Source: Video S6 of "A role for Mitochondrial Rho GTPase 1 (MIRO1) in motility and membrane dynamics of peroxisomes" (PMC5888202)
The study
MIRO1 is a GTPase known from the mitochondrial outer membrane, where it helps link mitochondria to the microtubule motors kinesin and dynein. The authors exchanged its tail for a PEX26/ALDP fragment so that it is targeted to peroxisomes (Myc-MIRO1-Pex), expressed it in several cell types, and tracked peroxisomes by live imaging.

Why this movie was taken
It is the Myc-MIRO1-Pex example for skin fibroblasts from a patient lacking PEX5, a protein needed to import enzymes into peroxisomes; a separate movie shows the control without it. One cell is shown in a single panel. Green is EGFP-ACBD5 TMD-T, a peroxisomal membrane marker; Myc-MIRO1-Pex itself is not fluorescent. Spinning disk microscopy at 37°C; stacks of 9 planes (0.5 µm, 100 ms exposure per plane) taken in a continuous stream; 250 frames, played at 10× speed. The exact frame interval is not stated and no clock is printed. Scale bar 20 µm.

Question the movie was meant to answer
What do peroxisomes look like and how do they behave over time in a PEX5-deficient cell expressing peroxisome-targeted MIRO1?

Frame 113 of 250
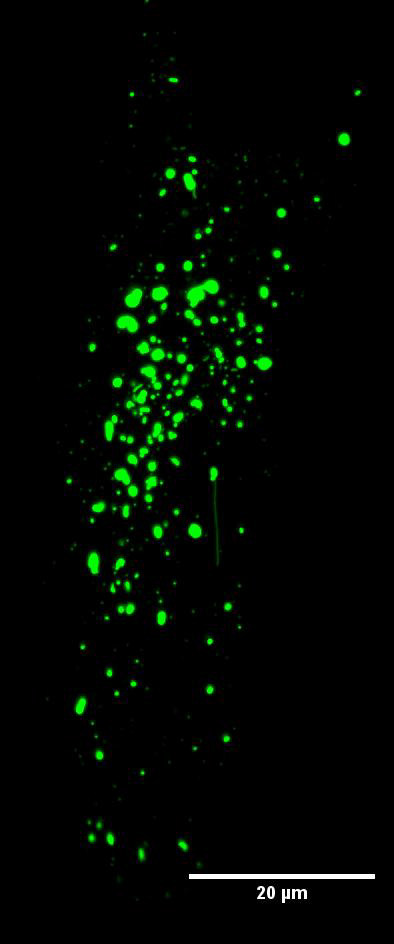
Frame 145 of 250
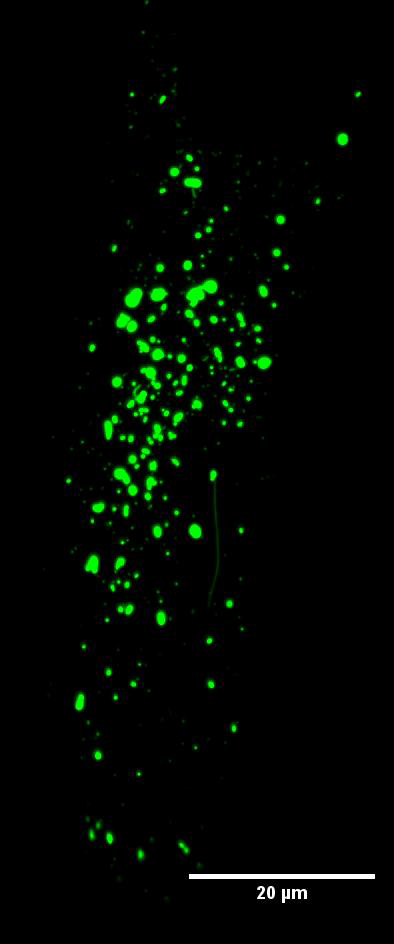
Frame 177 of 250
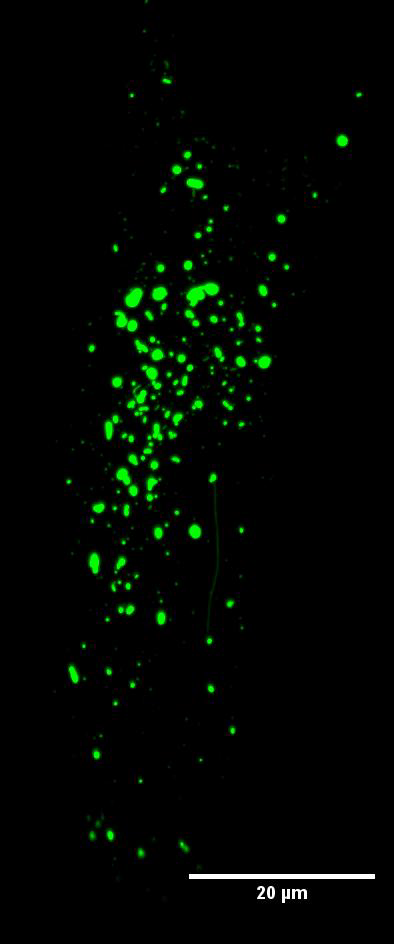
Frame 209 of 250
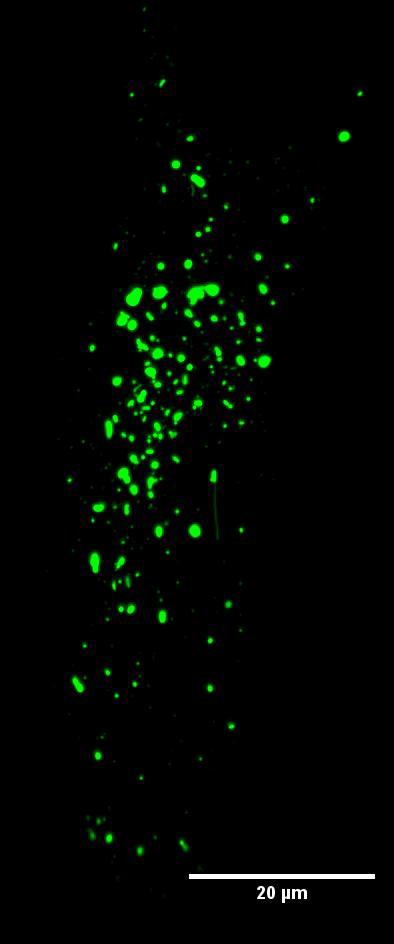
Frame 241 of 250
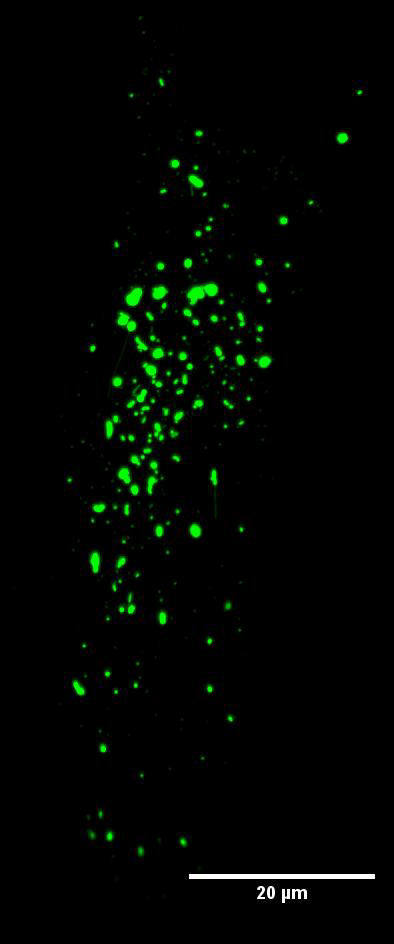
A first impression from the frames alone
Parent body shrinks and re-swells as it lends and regains membrane, which seems to require reversible loss of luminal volume. Seen: relative to a large neighbour, the parent's outline loses nearly half its area while the tubule grows to about 17 µm, then regains most of it after frame 200. Established: a thin tubule stores much area but little volume. Inference: if the body stays roughly round, losing half its outline area means losing well over half its volume, and the tubule cannot hold that. Water and small solutes would then have to leave and return, or the body flattens. A PEX5-deficient shell with little matrix protein might deflate more easily than a normal peroxisome. I know of no such volume cycle described. Saturation and bleaching make the area change uncertain.

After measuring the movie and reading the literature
Peroxisome shrinks while lending membrane to a tube
In one peroxisome (one event, one cell), pulling out a 16 µm tube made the body's outline shrink by about 30% and its membrane-marker signal roughly halve, and both came back after the tube recoiled; whether fluid left and re-entered the body cannot be told.

What cannot be tested comes first. There is one long event in one cell, no luminal marker, no depth information and no independent repeat, so a loss and return of luminal fluid cannot be decided from this movie. A shorter, 4 µm tubule on another body shows no clear area change.

What is seen: as a tubule of about 16 µm is drawn from a peroxisome, the body's outline, at a threshold that follows bleaching, falls from 123 px (frame 90) to 85 px (frame 200), about 31%. It begins to return within two frames of the recoil and reaches 129 px by frame 206. Video S9, the same event, shows the same step. A small neighbouring spot merges with the body and adds to the late outline.

Does the body shrink, or only dim? In phantoms, halving the marker at constant size already cuts the outline by 20-36%, so the outline alone proves nothing about size. The fitted size does better: phantoms that only dim keep their fitted size, whereas the real body goes from about 1.14 x 0.69 to 0.69 x 0.51 µm and a fixed-size fit is worse. Against this, simple Gaussian widths change little and reference widths also drift down. I favour real shrinkage plus dimming.

The body's fitted marker signal roughly halves and returns, 60k, 27k, 60k, while the tubule holds about 25k. The books are rough: at recoil the body gains up to twice what the tubule loses, and the totals of references rise by 23-71%. At recoil the tubule brightens about 1.7-fold per length, as if slack membrane thickens or folds.

The volume inference is not forced. A tube 97-125 nm wide would hold the lumen apparently lost, and extensions are reported as 80-200 nm. On recoil the body grows longer, not wider, so re-swelling is not shown.

The source paper shows this event in Figure 3C-D but does not measure the body. Its text says the body can supply little membrane, with a 16-fold area excess that works out at 1.6-fold. Figure 4A and the supplement instead shrink the body as the tubule grows. The marker favours the body as a source, though my area estimates do not close, and unlabelled ER lipid may well contribute. What is left as new is a measured, reversible loan in one event, a case of ordinary tube-pulling mechanics.

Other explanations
1. Net luminal efflux and return (first reader): 15%. For: apparent volume falls by half or more. Against: tubule lumen may hold it; return is by elongation. Untested directly.
2. Same size, only dimmer: 15% as whole explanation. For: half-marker phantoms lose 20-36% of outline, observed 31%; Gaussian widths change little. Against: fixed-size model fits worse at every frame tested from 120, clearly from 150; phantom fit keeps size. Certainly contributes.
3. ER adds much of the tubule lipid (authors): 40%. For: area books do not close from the body. Against as sole source: body marker drops. Not tested, since the marker is protein. The printed 16-fold area excess is 1.6-fold for the printed dimensions (5.03 v 3.14 µm²).
4. Depth change or flattening: 15%, untestable in a projection.
5. Merging of the neighbouring spot and of the tubule base: partial contributor to late outline; the spot overlaps already before recoil, so it does not make the step.
6. Bleaching, drift, focus: under 3% for the step.

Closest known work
PMC5888202 (source, opened) is nearest: same event, kymograph, and a model in which the body shrinks as the tubule grows. Left as new: a measurement of the body's loss and return, and of the tubule brightening at recoil, in one event.
PMC10215794 (opened, same group's review): 80-200 nm wide extensions, extension and retraction, ER supply argued; no parent-body measurement in the passages read.
PMC8853631 (passages opened): peroxisome membrane dynamics and tension; none in passages read.
PMC7001505 (passages opened): Miro and peroxisome fission; no such event there. PMC6284566 (keyword search only, no match).
PMC8832490 (opened for keywords, no match) and PMC4557341 (abstract only): motors pull tubes from giant vesicles; same mechanics in vitro.
PMC7673730, PMC9203271 (abstracts only): volume regulation on tubulation in endolysosomes and macropinosomes.

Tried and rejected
Uncorrected thresholds (bleaching mixed in). Automatic scale-bar reading of 29 px was wrong; 212 px taken from the contact sheet. First region for the second tubule missed it, repeated in a check. S5 streak rejected as a particle. References r400 and r531 gave poor Gaussian fits (rms 15-62) and were set aside; both still drift upward, as r134 and r530 do. r604 and r704 gave poor ellipse fits. My earlier statement that the marker balance is good to 25-30% is withdrawn. Absolute volumes and areas are not claimed.

